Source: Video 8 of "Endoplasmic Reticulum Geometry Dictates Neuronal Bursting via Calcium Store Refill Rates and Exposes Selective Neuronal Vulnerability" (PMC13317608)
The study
The authors alter the shape of the endoplasmic reticulum (ER), the cell's main internal calcium store, mostly in human stem-cell-derived cortical neurons, and ask what this does to calcium signalling. They also test primary skeletal muscle cells, in which calcium released from the store (the sarcoplasmic reticulum) initiates contraction.

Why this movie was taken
It is part of the muscle experiments. Primary mouse (C57BL/6) skeletal muscle cells, differentiated for 7 days, express the cytosolic calcium reporter GCaMP6s (brighter when calcium rises), shown here in greyscale in a single panel. The white arrow points to a cell overexpressing Rtn3a, an ER membrane-shaping protein used to change ER structure; the Rtn3a label itself is not shown as a separate colour. Cells receive electrical field stimulation (10 V, 20 ms pulses, 1 Hz) at 37°C; pulses are not marked in the frames checked. Widefield imaging with a 60× objective, one frame every 20 ms; the printed clock runs from 0.00 to 3.98 s. Scale bar 10 µm.

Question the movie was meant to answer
How does cytosolic calcium behave over time in each muscle cell during electrical stimulation, and how does the arrowed cell compare with its neighbours?

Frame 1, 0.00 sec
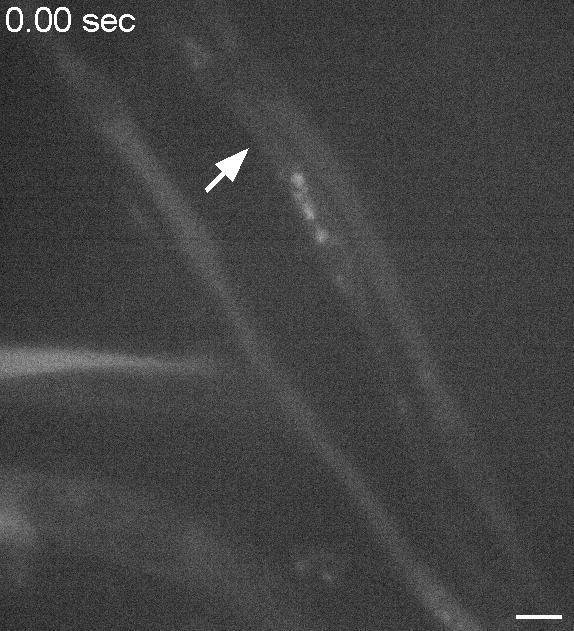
These are myotubes, long multinucleate muscle cells formed by fusion of myoblasts, and each keeps its calcium in the sarcoplasmic reticulum (SR). In skeletal muscle generally, a field pulse depolarises the surface membrane, the voltage sensor Cav1.1 mechanically opens the ryanodine receptor RyR1, and calcium floods from the SR to the myofilaments to trigger contraction. SERCA pumps then refill the store, ideally before the next pulse a second later. Rtn3a curves and tubulates ER membrane, so its overexpression in the arrowed cell could alter how the SR meets the surface membrane, how much calcium it holds, or how release spreads and is cleared.

At the start the myotubes appear to be at rest or between releases: GCaMP6s is dim along the arrowed cell and the slender myotube running beside it, with no wave or local hot spot of calcium. The tapering cell that ends near that neighbour is brighter, but one frame cannot separate higher calcium from more reporter or a thicker cell, so each cell must be judged against its own baseline. The row of bright granules in the arrowed cell is probably reporter aggregates or autofluorescent lysosomes rather than calcium release; if so, it should stay steady when calcium rises.

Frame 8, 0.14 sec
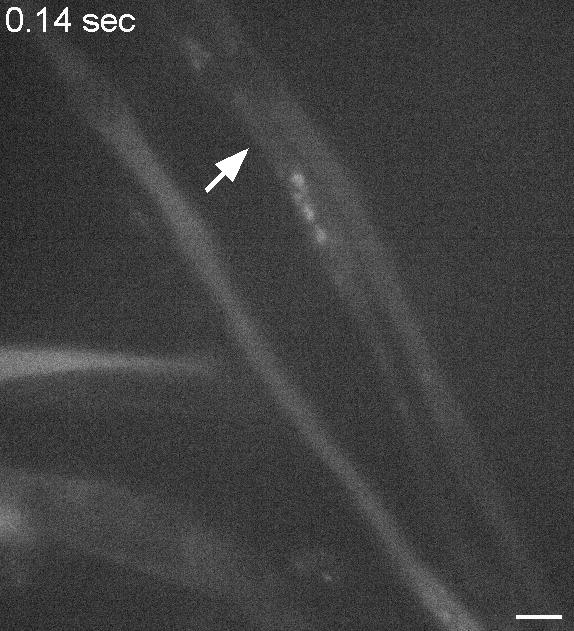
The myotubes first finish clearing an earlier release and then begin a new, stimulus-evoked one. Through 0.12 s the tapering cell loses about a third of its GCaMP6s signal above background, and the slender neighbour fades too. The background drops only a few per cent, so this is mainly calcium removal rather than bleaching, and the cells were not fully at rest when recording began.

At 0.14 s the slender neighbour brightens within one 20 ms frame along its whole visible length, well over 100 µm. A calcium wave passing from store to store, at roughly 100 µm/s in other cells, would cover only a few micrometres in that time. Near-simultaneous release fits a field pulse depolarising the surface membrane and opening RyR1 along the myotube, although the pulse itself is not marked.

The smooth band beside the granules, in or next to the arrowed Rtn3a cell, brightens in the same frame and nearly as much as the neighbour. The tapering cell reverses its decline, so it has probably begun to release as well. GCaMP6s responds slowly, so this is only the foot of the rise. The granules do not follow the calcium signal, consistent with aggregates or lysosomes, but they shift sideways by about 0.1 µm, a first hint of movement. No myotube has clearly shortened.

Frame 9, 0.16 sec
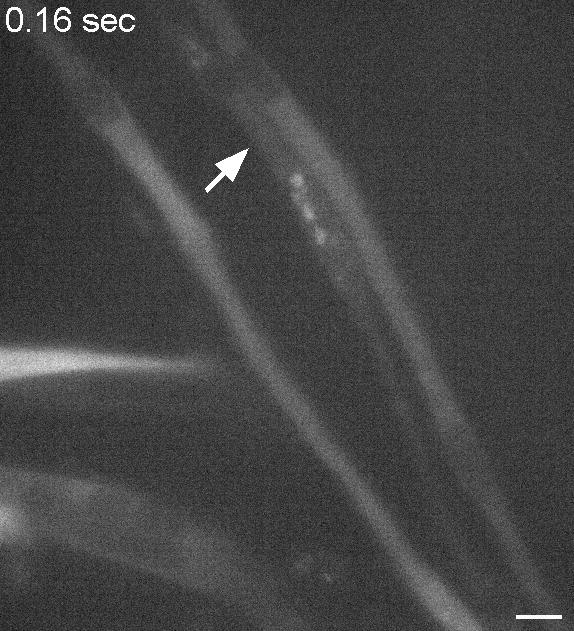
Calcium release is now under way in every myotube in view, as expected if one field pulse depolarised them all. The tapering cell brightens most steeply, well above its starting level. The slender neighbour gains more modestly and the broad cell below it also brightens. The tapering cell's larger jump may reflect more reporter rather than more calcium.

The arrowed Rtn3a cell is responding too, so its RyR1 release is not abolished. The rise is clear in the smooth band along one side and much weaker in the strip carrying the granules, where diffuse signal roughly doubles near the arrow. That strip may be thinner, release less calcium, or belong to a separate myotube alongside; widefield imaging cannot separate these, so which strand is the Rtn3a cell matters for the comparison.

The granules add little to the diffuse rise around them, strengthening the aggregate or lysosome reading. They have, however, moved about 0.2 µm sideways, away from the band, several times their jitter at rest. This probably reports a weak contraction in that strand or a neighbour, even though no myotube has clearly shortened.

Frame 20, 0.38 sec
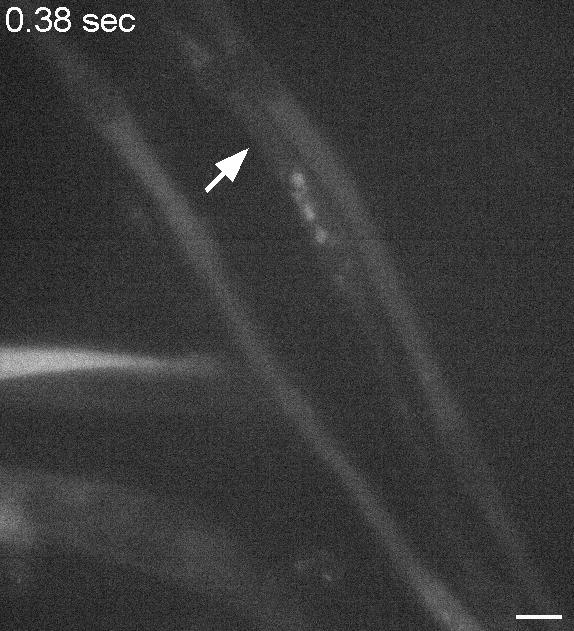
The myotubes have passed the peak of this release and are clearing calcium from the cytosol. The slender neighbour and the smooth band of the arrowed cell are brightest around 0.16–0.24 s, then fade along their whole visible lengths, and the broad cell fades too. Release has probably stopped as the membrane repolarised and RyR1 closed, leaving SERCA to pump calcium back into the SR. GCaMP6s also lets go of calcium slowly, so the true fall is probably faster than the fading.

The arrowed cell therefore both releases and recovers calcium. Its band may peak slightly later than the neighbour, but a frame or two is too little to credit to Rtn3a. The tapering cell dims but stays much the brightest, as it was at the start, which fits more reporter or a thicker cell.

The granules persist as the band rises and falls, further evidence that they are not release sites. Their sideways shift stays near 0.2 µm until about 0.22 s, is below 0.1 µm by 0.30 s and has almost vanished by 0.38 s, while the calcium signal around them is still well above rest. A displacement that follows each stage of the release but ends before the reporter does fits a small twitch, with GCaMP6s lagging behind it. Contraction is thus weak, or the cells are held by their attachments.

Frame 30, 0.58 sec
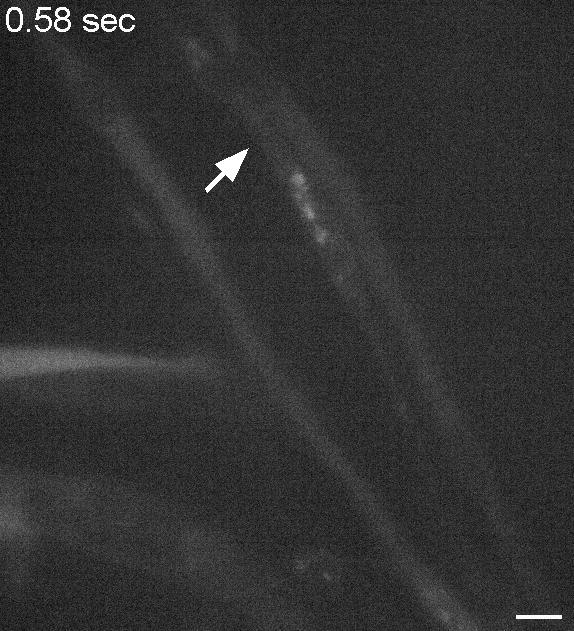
Every myotube keeps clearing calcium, with no second release interrupting the decline. The slender neighbour, the tapering cell, the broad cell and the smooth band of the arrowed cell all dim progressively and along their visible lengths, as expected if SERCA spread throughout the SR is refilling the store. No local hot spot or travelling wave lingers, so RyR1 release has probably stayed shut off, leaving about half a second before the next 1 Hz pulse is due.

The arrowed cell's band fades close to the level of the granule strip, giving no obvious sign that Rtn3a prolongs the calcium rise. Slow GCaMP6s unbinding could still hide a modest difference in clearance. The strip's diffuse signal near the arrow also returns to where it stood before the pulse, having roughly doubled at the peak, so the strip took part in this release with a much smaller rise than the band. Its steadily glowing granules hide this by eye.

The tapering cell loses much of its brightness, so calcium contributed substantially to it, though more reporter or thickness may still explain why it remains brightest.

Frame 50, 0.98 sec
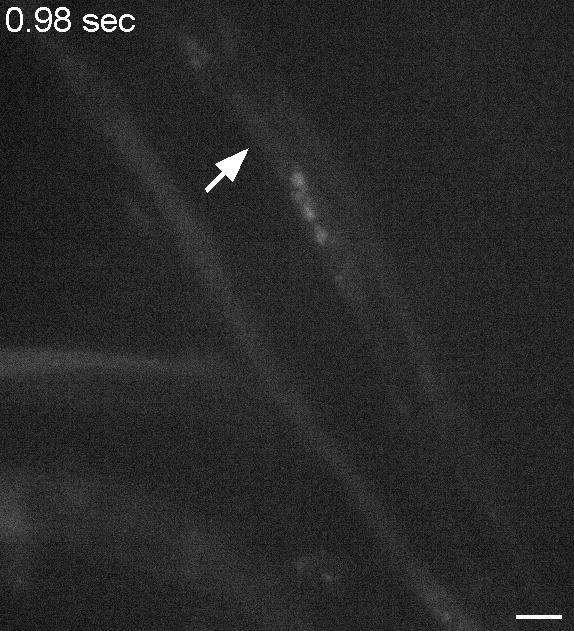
The myotubes finish most of their calcium clearance and settle toward rest, with no new release in this interval. The tapering cell dims clearly until about 0.78 s and then more slowly, as expected when less calcium remains for SERCA to pump, although slow GCaMP6s unbinding shapes this tail too. It falls to about a seventh of its peak signal above background, so calcium explained most of its earlier brightness. It still ends about two and a half times brighter than the slender neighbour, which leaves room for more reporter, greater thickness or a higher resting level.

The arrowed cell's smooth band ends as faint as the slender neighbour and about level with the diffuse signal of the granule strip, so Rtn3a has not left a visibly sustained calcium rise. Such a weak signal cannot exclude a modest change in clearance. The granules persist, consistent with aggregates or lysosomes.

If pulses keep 1 Hz timing, the next release is due near 1.12 s and will test whether these stores have refilled enough to respond again.

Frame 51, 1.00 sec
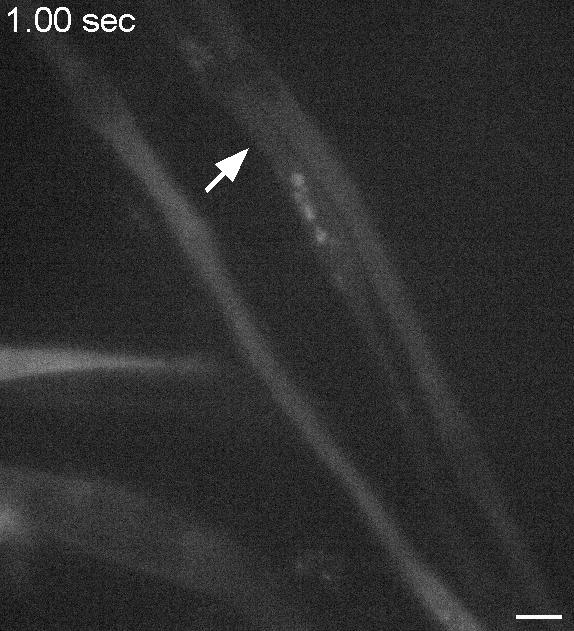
Every myotube has begun a second calcium release, so the stores recovered enough to be triggered again. Within one 20 ms frame GCaMP6s brightens along the whole visible length of the slender neighbour and of the smooth band, and in the tapering and broad cells. Such synchrony across separate cells again favours a field pulse opening RyR1 in all of them over spontaneous release or a travelling wave. It comes about 0.86 s after the first release, not near 1.12 s as I predicted, so either the pulses or the printed clock do not keep exact 1 Hz timing.

The diffuse signal in the granule strip also rises, about half as much as the smooth band, so the strip takes part again. The arrow tip meets the strip first; if the strip is a separate Rtn3a myotube, my comparisons based on the band describe the wrong cell. The granules do not follow the calcium rise, so they still look like aggregates or lysosomes. They are about 0.1 µm off their resting position, as at the first onset, and no myotube has clearly shortened.

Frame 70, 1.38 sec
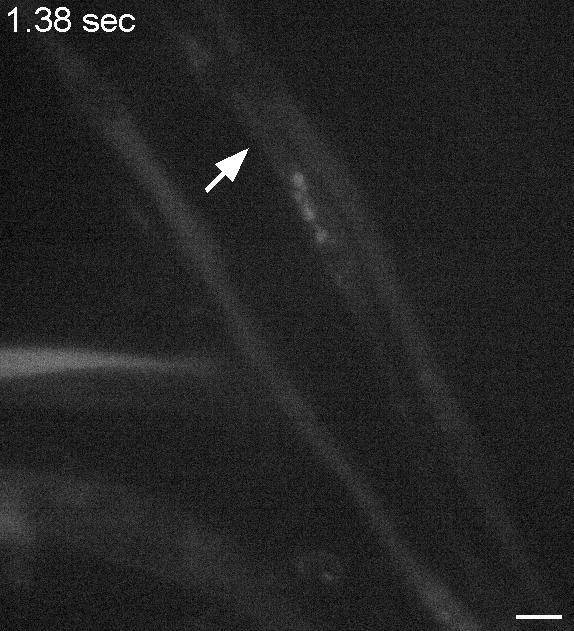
The myotubes complete the rise of their second calcium release and then clear it, repeating the first cycle. The slender neighbour and the tapering cell are brightest near 1.06 s and dim steadily afterwards, with the broad cell also fading by 1.38 s. This fits RyR1 closing soon after the pulse while SERCA returns calcium to the SR, with slow GCaMP6s unbinding stretching the fall.

The smooth band beside the granules lags only slightly on the way up: at 1.00 s it has made nearly half of its rise when the slender neighbour has made about three-fifths, and a frame later the two are almost equal. At 1.12 s it keeps about four-fifths of its rise, against about three-quarters in the neighbour. A slightly later peak was hinted at in the first release, so a small difference in release or early clearance is plausible, amounting to roughly 20 ms. Both are dim by 1.38 s, so no sustained rise follows. Linking the delay to Rtn3a remains a guess, because the arrow may mark the granule strip, whose diffuse signal rises much less.

The granules again swing about 0.25 µm sideways around 1.06 s and are almost back by about 1.18 s, so the small twitch-like movement recurs with the second release. No myotube clearly shortens.

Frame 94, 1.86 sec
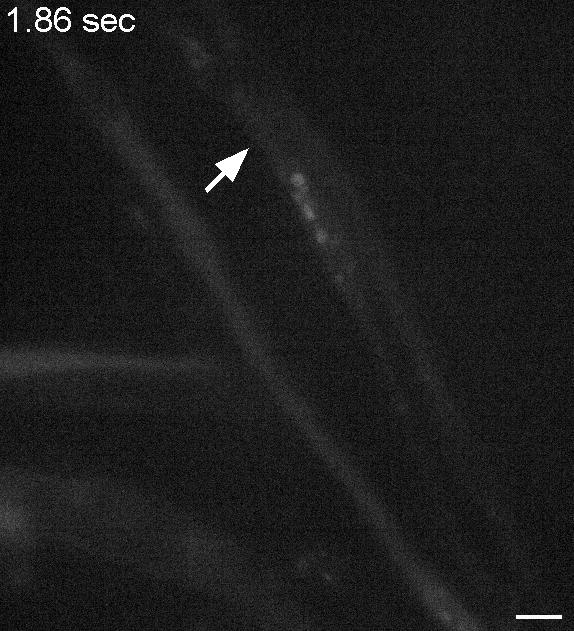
The myotubes finish clearing calcium from the second release, and the slender neighbour appears to begin a third. Until about 1.70 s the tapering cell dims clearly and then levels off, repeating the earlier slowing tail as SERCA runs short of cytosolic calcium to pump. The smooth band sinks to the same faint level as the slender neighbour, so whichever strand carries Rtn3a, a second release has left no visible calcium build-up.

At 1.86 s the slender neighbour is brighter along much of its visible length than at 1.78 s, and the granule strip gains slightly, while the tapering cell gains little and the smooth band shows no clear rise. This small step comes 0.86 s after the second onset, the same spacing as before, which favours a new pulse over flicker. Such regular spacing suggests steady 1 Hz pulses with a printed clock that probably runs slow, rather than irregular stimulation.

The band's lag fits its slower earlier rises, but a dim signal in one onset frame cannot show weaker release. The granules have not clearly moved yet.

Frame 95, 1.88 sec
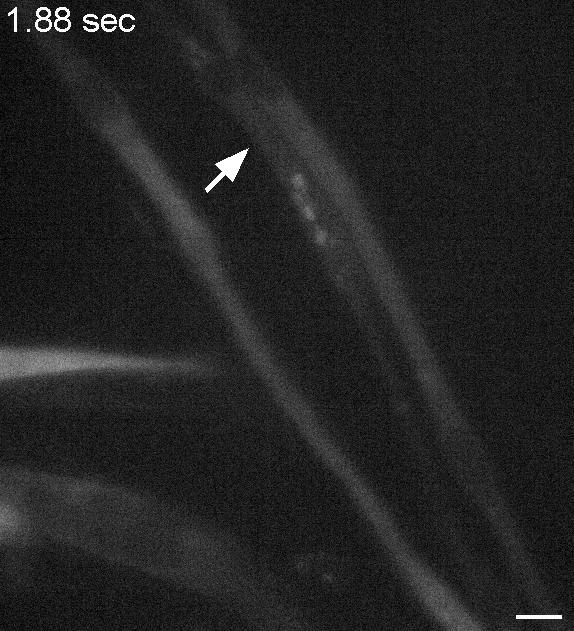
Every myotube has now joined the third calcium release, confirming that the slender neighbour's small rise at 1.86 s was the foot of a shared response. Within one 20 ms frame GCaMP6s brightens along the neighbour and the smooth band and across the broad cell, while the tapering cell jumps most steeply, as it did in the first cycle. This synchrony again fits a field pulse opening RyR1 in all of them, and shows that their stores still hold releasable calcium after two releases.

The smooth band climbs from its faint resting level to more than three times that signal along its length, so any lag in its onset is probably only about a frame; its later peak still needs testing in this cycle. The granule strip's diffuse signal rises less. Near the arrow it blends into the band, suggesting two parts of one Rtn3a myotube, although overlapping cells would look similar in widefield. The granules do not follow the calcium rise, but they have begun another sideways shift, a little over 0.1 µm so far. No shortening is clear.

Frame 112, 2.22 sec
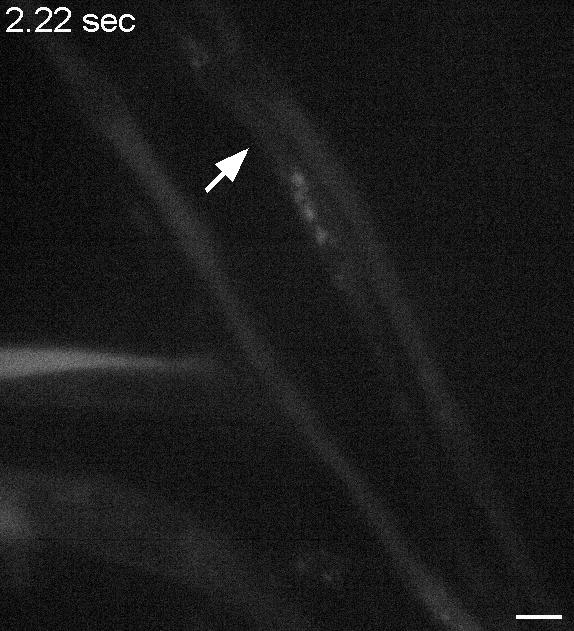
The myotubes finish the rise of their third calcium release and then clear it, much as in the first two cycles. GCaMP6s is near its brightest in every cell around 1.94 s. The slender neighbour is already dimmer by 2.00 s, while the smooth band holds most of its signal before fading along its length. That delay of about 20 ms has now recurred, so slower release or slower early clearance in the band is more plausible, though tying it to Rtn3a still depends on which strand is marked. Both are dim by 2.22 s, so the delay is not a sustained calcium rise. The tapering cell fades more gradually and remains brightest.

The granule strip has now risen earlier than the band in all three cycles, though by a much smaller amount. Light spilling from the band could not run ahead of it, so the strip probably makes a calcium rise of its own, which favours a separate strand.

The granules shift about 0.2 µm sideways around 1.90–1.94 s and are almost back by 2.06 s, a third twitch-like movement. The slender neighbour also shows a slight shoulder in its outline that narrows as the signal falls; it lasts longer than the granule shift, so it may mostly be a thicker region revealed by brighter reporter.

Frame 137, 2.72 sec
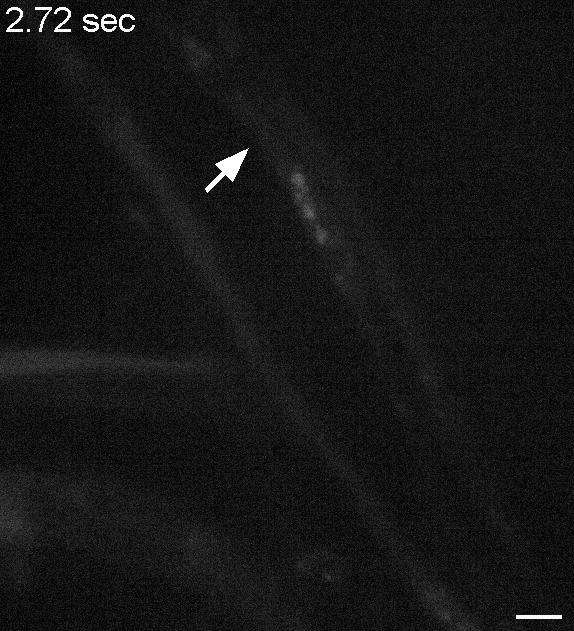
The myotubes finish removing calcium from the cytosol after the third release, the third recovery in a row. The tapering cell dims fast until about 2.48 s and then slowly, as before. SERCA has less calcium left to pump, and slow GCaMP6s unbinding probably adds to the tail.

The smooth band beside the granules and the slender neighbour settle to about the same faint level by about 2.64 s. The band's repeated late peak therefore does not leave it behind at the end. This points to a small difference in release or early clearance rather than a generally weak SERCA, though reporter amount also sets these dim levels and it remains uncertain which strand carries Rtn3a.

At the 0.86 s spacing a fourth release is due about now, but no cell clearly brightens yet, which is within a frame or so of that timing. The granules stay in place through this quiet interval, and no myotube clearly shortens.

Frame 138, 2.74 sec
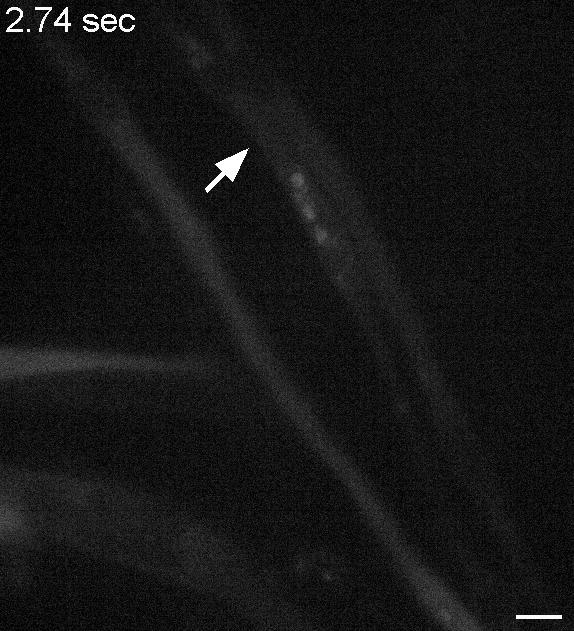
Every myotube has begun a fourth calcium release, so three rounds of release and recovery have left the stores able to respond. Within one 20 ms frame, GCaMP6s brightens along the whole visible length of the slender neighbour and of the smooth band beside the granules, and in the tapering and broad cells. The tapering cell gains most in absolute terms, but this is a small step for so bright a cell. The onset comes 0.86–0.88 s after the third, which supports regular pulses opening RyR1 in all the cells at once and a printed clock that probably runs slow.

The band rises in the same frame as the neighbour, though less strongly, so any difference there probably lies in the rise after onset rather than in triggering. Near the arrow, diffuse signal spans from the granule side to the band. That evenness need not mean a single broad myotube, because the strip again starts its smaller rise ahead of the band and so briefly matches it. The granules do not brighten; they begin to shift, by about 0.1 µm, and no shortening is clear.

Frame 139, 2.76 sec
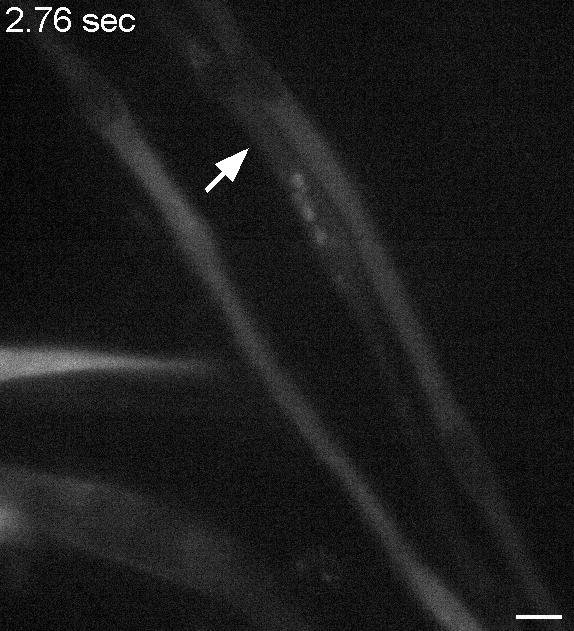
Calcium release is climbing steeply in the fourth cycle. Within 20 ms GCaMP6s brightens most in the tapering cell, as in the first and third cycles, and clearly in the slender neighbour, the broad cell and the smooth band. RyR1 has probably already opened, with the reporter still catching up, so the fourth release shows no obvious failure from depleted stores.

The band now gains strongly along its whole length and comes close to the neighbour's brightness, leaving little room for a slow rise; the recurrent late peak may instead reflect slower early clearance. The granule strip gains much less, and a darker line separates it from the band beside the granules. Two adjacent cells are plausible, and the arrow meets the weakly responding strip first.

The granules do not brighten, but they are now shifted nearly 0.2 µm away from the band, as in every earlier release, so a small contraction probably accompanies this rise. The slender neighbour's slight shoulder returns too, though brightening also sharpens its outline.

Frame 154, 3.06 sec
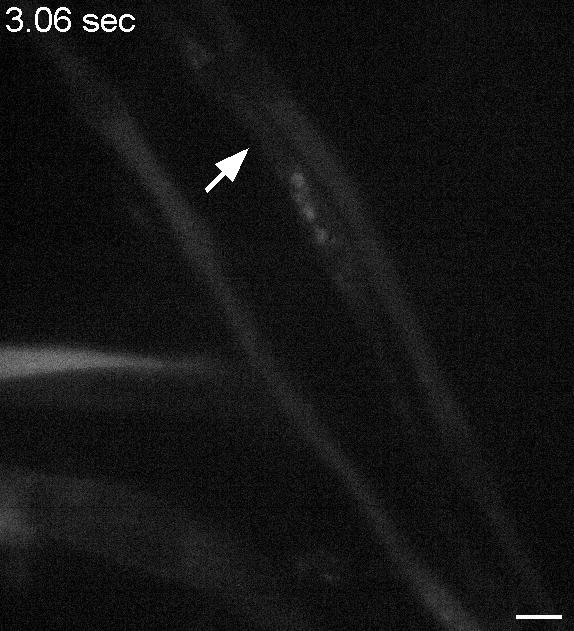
The myotubes complete their fourth calcium release and move into clearance, with no sign that four closely spaced releases are overwhelming SERCA. GCaMP6s is brightest around 2.80 s in the slender neighbour and the broad cell, then fades along their visible lengths. The tapering cell stays near its peak until about 2.86 s and declines more gradually, so late or prolonged peaks are not unique to the smooth band.

The band again holds most of its signal at 2.86 s, when the slender neighbour is already dimmer. Since it had risen almost as steeply, slower early clearance or a longer release fits better than slow onset. It is dim by 3.06 s, however, and the tapering cell's similar hold means ordinary variation between cells could explain the delay without Rtn3a.

The granules stay shifted by about 0.24 µm from 2.80 to 2.84 s and are below 0.1 µm by about 2.90 s, ending their movement well before calcium signal returns to rest, as a brief twitch would. The slender neighbour's shoulder narrows more slowly, alongside the fading signal, so it gives weaker evidence of contraction.

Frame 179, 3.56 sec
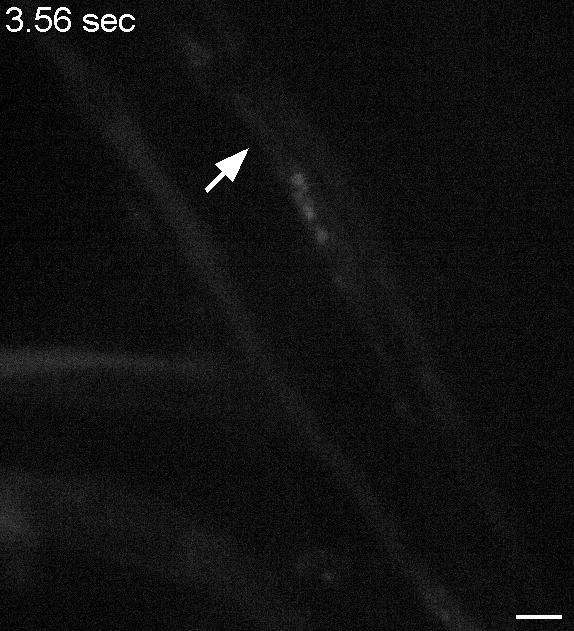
The myotubes return most of the fourth release to their stores, and cytosolic calcium again settles before the next pulse. GCaMP6s falls fastest in the tapering cell until about 3.32–3.40 s and then flattens, as in earlier cycles. By 3.56 s that cell has lost most of its peak signal, so its brightness there was mostly calcium-dependent, though it remains two to three times brighter than the slender neighbour.

The smooth band fades to the same faint level as the slender neighbour, about level with the granule strip's diffuse signal. Whichever strand carries Rtn3a, four releases have left no visible calcium build-up; a small change in resting calcium could still be hidden at this brightness.

The tapering cell's wedge looks slimmer and more even along its length as calcium falls, and the neighbour's shoulder straightens. Fading edges probably explain most of this, because the granules, which do not depend on calcium, had already returned to their resting position and stay there. At the established spacing, a fifth release is due near 3.60 s; none has begun.

